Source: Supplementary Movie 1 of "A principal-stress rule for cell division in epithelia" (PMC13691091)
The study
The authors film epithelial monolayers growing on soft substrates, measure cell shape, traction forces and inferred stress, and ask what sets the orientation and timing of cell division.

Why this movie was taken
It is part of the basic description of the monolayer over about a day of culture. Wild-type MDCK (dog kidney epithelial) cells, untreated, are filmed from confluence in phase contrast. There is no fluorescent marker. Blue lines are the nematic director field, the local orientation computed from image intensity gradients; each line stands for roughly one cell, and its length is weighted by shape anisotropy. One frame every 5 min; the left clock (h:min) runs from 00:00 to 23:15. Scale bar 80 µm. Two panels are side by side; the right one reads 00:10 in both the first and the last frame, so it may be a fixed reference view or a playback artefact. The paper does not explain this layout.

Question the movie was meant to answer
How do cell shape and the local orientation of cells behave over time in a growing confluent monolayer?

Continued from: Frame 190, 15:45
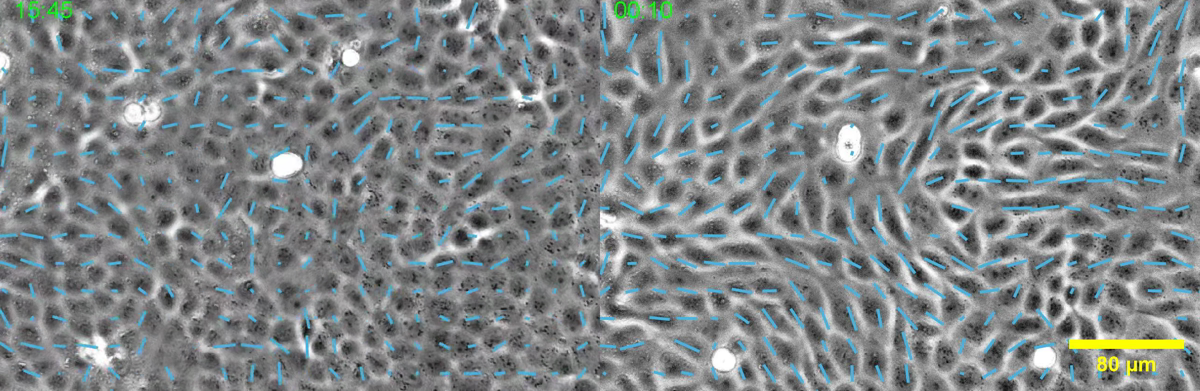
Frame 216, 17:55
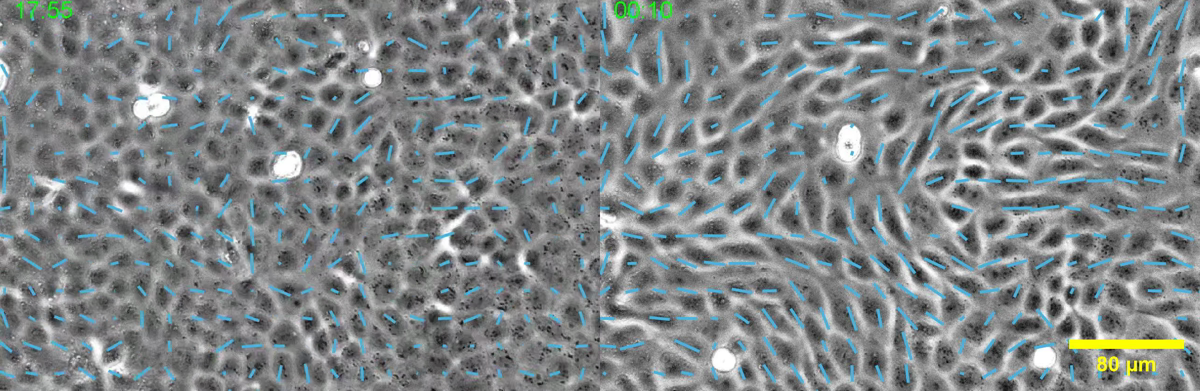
The sheet adds further divisions right of the central body, near the pair that divided earlier. A neighbouring cell narrows into an upright sliver by 16:05, and by 16:30 a bright star of thick borders joins several small dark cells. Another dark cell emerges above it by 17:10. By 17:55 most have lower contrast around a shrinking arc, as daughters re-adhering and flattening would, though I cannot assign each to a mother. Below this cluster, a cell is beaded at 16:45 and by 17:30 a compact dark cell lies against a thick bright bar, probably another division.

At lower left, the ragged mass becomes star-shaped by 16:30, then a shrinking bright streak between dark cells, so division fits it. Beside it, however, a small speckled ring appears by about 16:45 and enlarges without dividing for over an hour, so one cell or fragment there may be failing.

The refractile pair left by the speckled cell persists another two hours without spreading, strengthening the extrusion reading. The central body rounds up, then looks lumpy, still undivided.

Nearby cells in the upper right keep their horizontal axis, so local division does not erase this remaining alignment; elsewhere directors stay short and variable.

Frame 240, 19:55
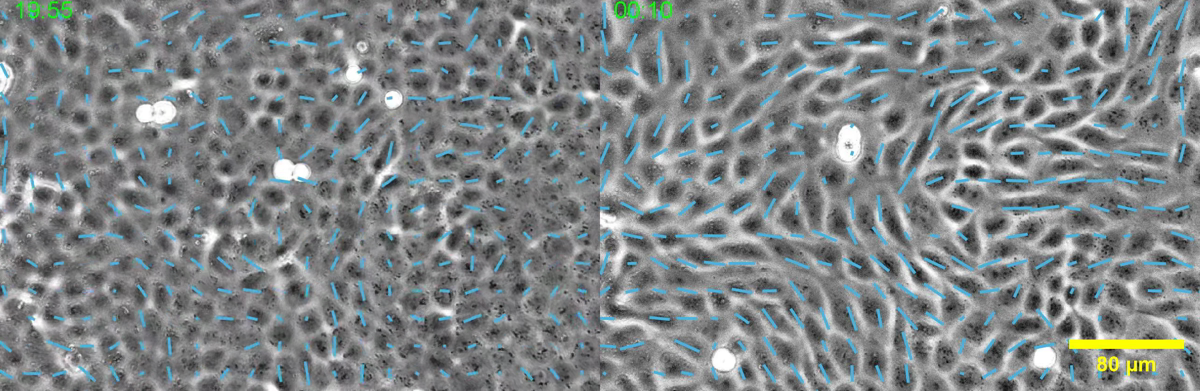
The sheet is packing into a small-celled cobblestone while divisions and probable cell losses continue side by side. Left of the central body, a cell beaded since about 18:00 splits at 18:35, gives way to compact dark cells beside a bright border by 18:55, and these lose contrast by 19:55, as daughters flattening after mitosis would. Below it, another speckled cell stays a bright-edged ring from about 18:35 to 19:15, then breaks into ragged streaks. This slower course leaves death or an irregular division open; the speckled ring at lower left also persists.

Near the top, beside the body shed earlier, a cell turns dark, granular and compact by about 18:30, becomes a bright, ragged patch at 19:05 and by 19:25 is a small, smooth, bright body that stays round. Darkening and shrinking before brightening resembles the earlier loss there, so extrusion is more likely than mitosis.

The central body shows two round lobes again by 18:15. They swivel together without spreading for 100 minutes, so they are probably attached remnants turning on the sheet, not new daughters. Most directors stay short, and the horizontal order in the upper right is now patchy, consistent with crowding keeping cells nearly isotropic.

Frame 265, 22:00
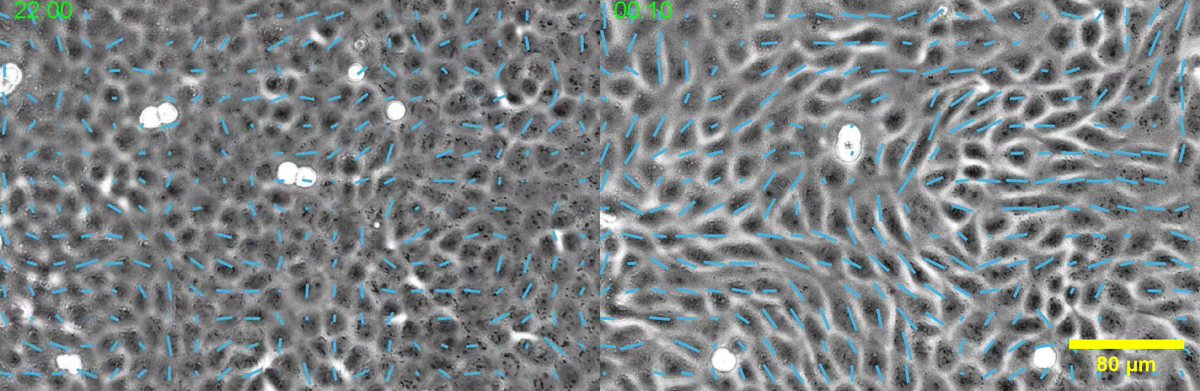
The sheet probably extrudes another cell while it goes on dividing. Near the lower-left edge, the granular, ring-like cell that has been there since about 16:45 keeps its speckled ring until 21:10, becomes a bright body by 21:15 and is lumpy and lobed by 21:45 to 22:00, with flattened neighbours curving around it. Hours of speckling then abrupt rounding resembles the earlier loss left of the central body, probably apoptosis followed by neighbours contracting and closing beneath it. The lobes could be blebs; forty-five minutes of rounding alone would not exclude mitosis, but the long speckled phase argues against it.

Farther up, a cell beaded at 21:00 becomes a ragged bright cluster by 21:15, then compact dark cells joined by bright borders by 21:40. This faster course fits division, though I cannot assign both daughters.

The body that rounded near the top by about 19:25 stays single for over two more hours, so extrusion now fits better than mitotic rounding. The two older pairs also remain unspread.

The surrounding cells remain cobblestone-like with mostly short directors, so these gains and losses produce no lasting long-range alignment.

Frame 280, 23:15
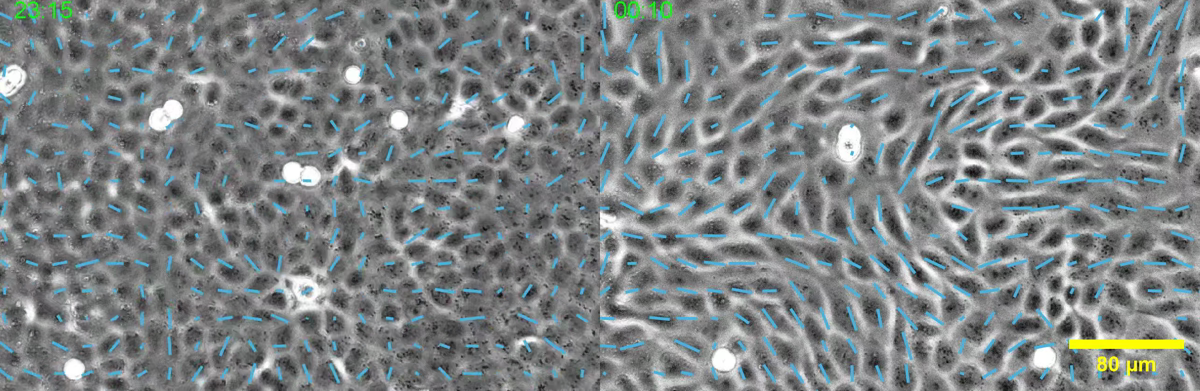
The sheet ends the movie as a small-celled cobblestone that is still both dividing and losing cells. Toward the upper right, a cell turns suddenly into a dark, bright-rimmed lens at 23:05 and is a bright, rounded body by 23:10 to 23:15. That repeats the collapse seen near the top at 07:20, so apoptotic extrusion is likely. Near the bottom, a large flat cell that had been quiet contracts from 23:00 inside a bright collar, leaving a bright rosette by 23:15 with neighbours pointing toward it. Neighbours closing around an extruding cell would look like this, but rapid mitotic rounding is not excluded.

Just right of the central body, a speckle-rimmed cell gives way to a bright, ragged patch by 22:40 between compact dark cells, probably a division, though some of those cells were there before and its axis is unclear. Farther up and right, a cell is rounded by 22:30 and ragged by 23:00, also probably mitotic.

The lower-left body becomes smooth and stays round for an hour, so its lobes were not cytokinesis.

Compared with the start, the field holds about half again as many cells, with median area down by about a third, and clearly elongated cells have fallen from about 18% to 4%. Proliferative crowding may have contributed, though this movie cannot separate density from changing stress.

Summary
This untreated MDCK sheet balances actomyosin tension, cell-cell and substrate adhesion, and proliferation; cell shape records that balance. At 00:00 it is confluent, with parallel spindle cells beside nearly isotropic ones and a sharp turn in orientation resembling a +1/2 defect, which stays recognisable for about four hours despite local divisions. Elongation falls from the start: clearly elongated cells drop from about 18% to 12% by 03:30 and 4% by 08:55, then hardly change. Neighbour alignment lasts longer, falling mainly between 04:15 and 07:25. Divisions are scattered and continue to the end: a cell draws in, often beads, brightens, and leaves two compact daughters that re-spread over an hour or more. The field ends with about half again as many cells, median area down from about 475 to 310 µm². Some cells are probably shed: one near the top collapses at 07:20 and is a bright body by 07:45, and slowly speckled cells rise abruptly at 14:35 and 21:15. The central two-lobed body never spreads. No lasting gap opens, so neighbours apparently absorb both gains and losses.

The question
The movie answers much of it. Cells change from elongated and locally aligned to compact and nearly isotropic. Elongation is lost first, local alignment a few hours later, and longer-range order does not return, although short horizontal patches survive. Orientation is therefore persistent for hours but not permanent. Directors come from image gradients, so bright dividing or extruded cells can distort them locally, but the outlines of the cells show the same decline. In the companion stress movie of this field, principal stress axes lie broadly along the directors, so shape, stress and density change together and one field cannot assign a cause. Division orientation is suggestive only: of 14 divisions with fairly clear daughters, about eight separated within 30° of the local directors and three or four beyond 60°.

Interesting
First, elongation is lost by 08:55, when cell number has risen only about a fifth, and then stays flat while the field adds roughly another quarter. Shape may relax once density or tension crosses a threshold, rather than following density steadily. Confidence is good for the timing, low for the mechanism. Track nuclei and traction while blocking proliferation; separately, reduce myosin activity.

Second, cells seem to leave by two routes: sudden collapse into a dark, sharp-edged shape that rounds up within 5 to 25 minutes (07:20, and again at 23:05), or hours of speckling before an abrupt bright body appears (14:35, 21:15). Briefly beaded cells instead mostly divide. Confidence is moderate, because no death marker is present and the 23:05 cell is followed for only ten minutes. Image histone and caspase reporters together, with z-stacks showing whether neighbours close beneath.

Third, among the spindle cells three divisions (01:55, 02:35, 03:45) ran close to the shared axis, whereas beside the central body two (03:30, 09:25) ran across theirs. Strongly elongated neighbourhoods may guide the spindle better than regions of turning orientation. Confidence is low from so few events. Track spindle angle against cell shape and stress in many divisions, near and far from defects, with E-cadherin coupling perturbed.

